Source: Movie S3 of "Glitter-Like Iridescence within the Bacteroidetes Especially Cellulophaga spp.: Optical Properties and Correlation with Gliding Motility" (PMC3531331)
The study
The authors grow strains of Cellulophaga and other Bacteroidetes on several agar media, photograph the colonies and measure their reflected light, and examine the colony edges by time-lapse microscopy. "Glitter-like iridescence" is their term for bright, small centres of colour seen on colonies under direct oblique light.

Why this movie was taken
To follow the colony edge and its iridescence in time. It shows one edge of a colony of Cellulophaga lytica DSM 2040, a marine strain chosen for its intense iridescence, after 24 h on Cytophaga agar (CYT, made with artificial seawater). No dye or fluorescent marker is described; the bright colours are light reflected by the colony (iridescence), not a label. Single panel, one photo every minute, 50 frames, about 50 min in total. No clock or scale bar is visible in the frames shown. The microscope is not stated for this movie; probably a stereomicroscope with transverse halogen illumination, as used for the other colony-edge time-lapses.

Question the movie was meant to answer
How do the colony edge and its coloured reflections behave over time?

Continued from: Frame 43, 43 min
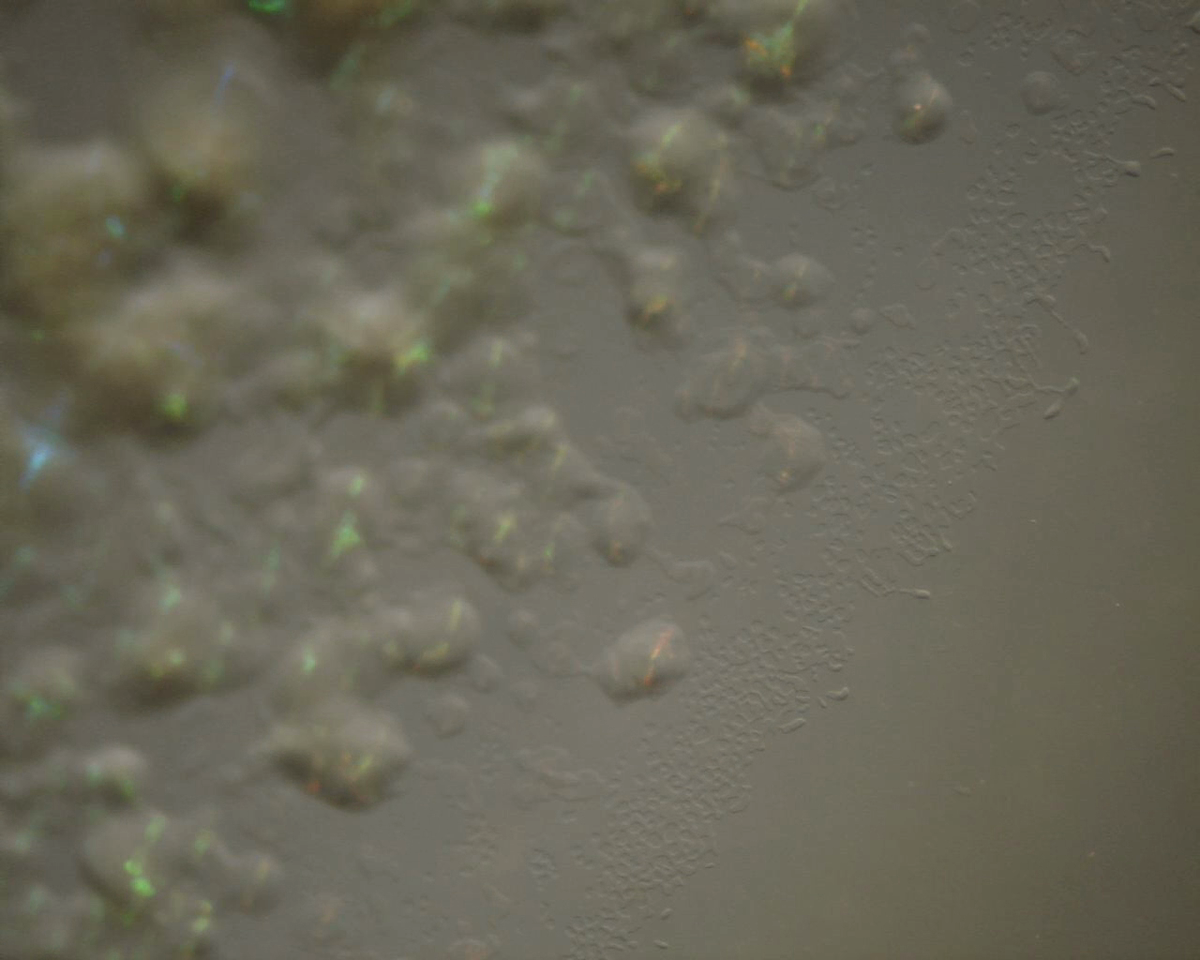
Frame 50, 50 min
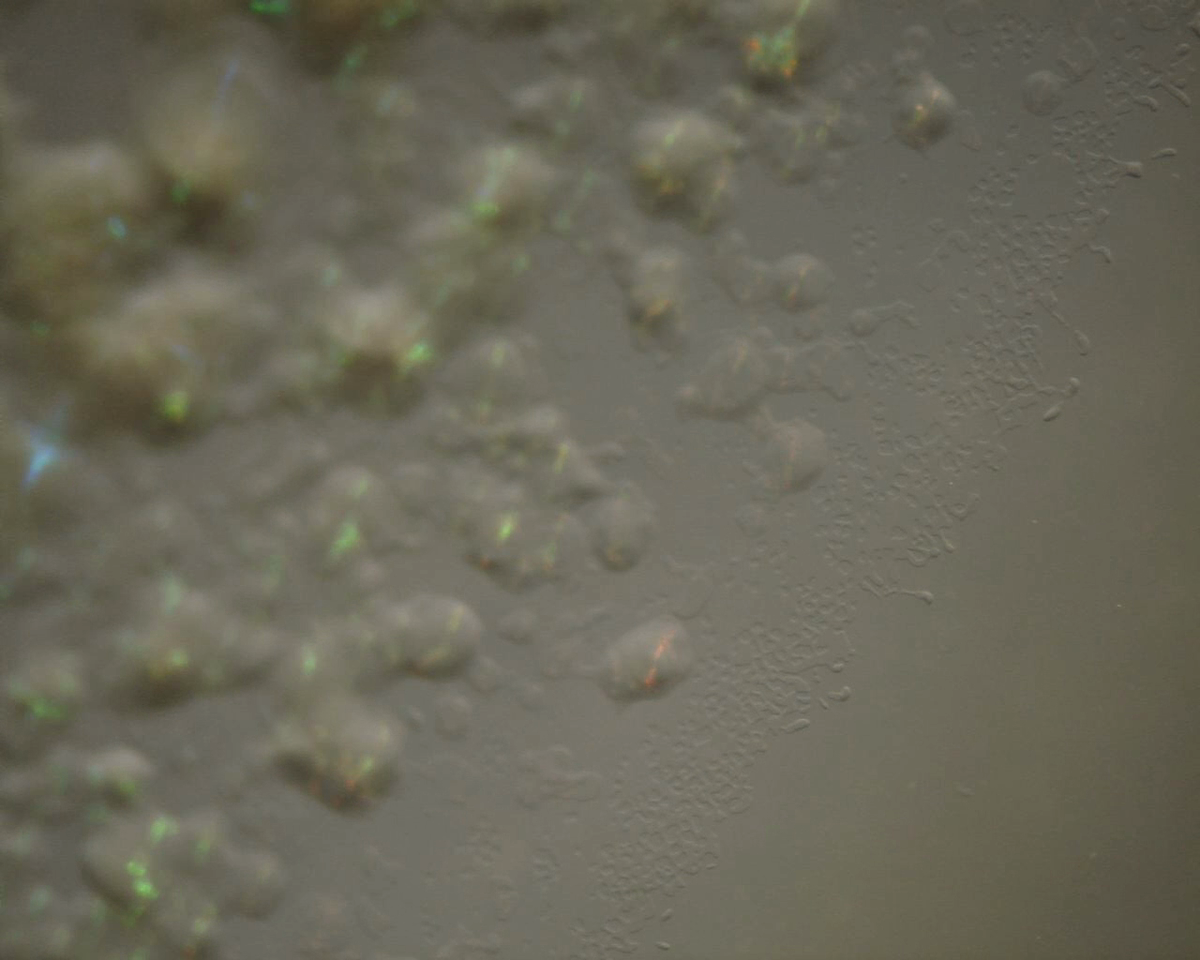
The colony is still trading cells between mounds and film while its net edge barely moves, with only slight creep at a few leading rafts. The mid-zone cluster has drawn into a rounder body, more distinct from its inner neighbour, while its outward trail has faded to flat remnants. Cells therefore probably retreated along the trail or dispersed into the film. Nearer the fringe, the small dome has rejoined the flat patch it had released, which now extends from it as two thin outward arms, so separation at this scale is reversible.

The bulb of the branched aggregate has reached its strongest relief so far, on a thin strand to a parent that keeps its own height. Its glint is now a longer but dim streak, again showing that a thicker pile is not automatically brighter. The compact dome's long-wavelength streak, by contrast, is stronger and more continuous, while the dome stays put. Most interior glints also persist.

Across 50 minutes, trails and flat lobes repeatedly form and fade, several outer domes grow steadily, and thick mounds hold much of their reflecting order as cells shift locally. Gliding and adhesion are the likely drivers, but neither was tested here.

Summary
The *C. lytica* colony margin is a moving population: small rafts of cells form a fringe on bare agar, a thin film lies behind it, and cells pile into mounds further in. Light is reflected without dye, probably by ordered layers of packed rods, as electron microscopy of another strain of this species shows (PMC4730217). The fringe crept outward by roughly a third of the compact dome's length. Its leading rafts did most of this in the first 20 min; stretches beside the compact dome kept filling forward until about 36 to 43 min. Behind it, cells moved between film and mounds. The branched aggregate extended a finger (14 min) that opened into a flat lobe (21 min), rounded into a bulb (29 to 36 min) and kept rising to 50 min on a thin neck. The mid-zone cluster repeatedly extended and lost a trail, then rounded up and gained a glint by 36 min. A small dome released its trail by 36 min and rejoined it after 43 min. The compact dome rounded up by 7 min while faint streaks already on it strengthened, and it kept them to the end; another dome near the fringe grew steadily. Larger inner mounds changed more slowly and mostly kept their glints. Gliding and adhesion are the likely drivers, with wet-film tension as an alternative.

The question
The movie answers this clearly for overall behaviour and only partly for mechanism. The edge advances slowly and unevenly while cells just behind it reorganise much more; without a scale bar no speed follows. Colour sits on mounds, hardly at all on film or fringe. Glints on thick mounds persist for tens of minutes while changing shape and brightness, whereas those on small bodies are less steady. The bulb shows this best: its glint strengthened as it first piled up (14 to 36 min), then fell below half by 43 min although the bulb kept rising. Thickness is therefore not enough; order, tilt or surface slope must also matter. Glitter is patchy but fairly durable. The frames cannot separate changes in cell packing from changes in surface slope toward the lamp.

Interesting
First, the rough fringe narrows from behind: after about 21 min its inner part gives way to smooth film, while its front moves little. Rafts may coalesce into film, or cells may be drawn back toward mounds. I am fairly sure of the narrowing, unsure of the cause. Tracking sparse fluorescent cells would show where they go.

Second, outer mounds reflect longer wavelengths than inner ones throughout: the innermost glints are mostly short-wavelength, those nearest the fringe almost all long-wavelength. Packing might tighten with age or depth, and cell width affects colour in another strain (PMC10425352), but viewing angle could also explain it. I am confident of the gradient, not of its cause; angle-resolved spectra with electron microscopy of the same mounds would test it.

Third, streaks on separate mounds often share an orientation. Cells may align across the colony, or the lamp may select similarly tilted surfaces, which I think likelier. Rotating the plate under a fixed lamp would distinguish these: colony-set streaks would turn with it. Non-gliding mutants could test whether mound turnover needs motility.

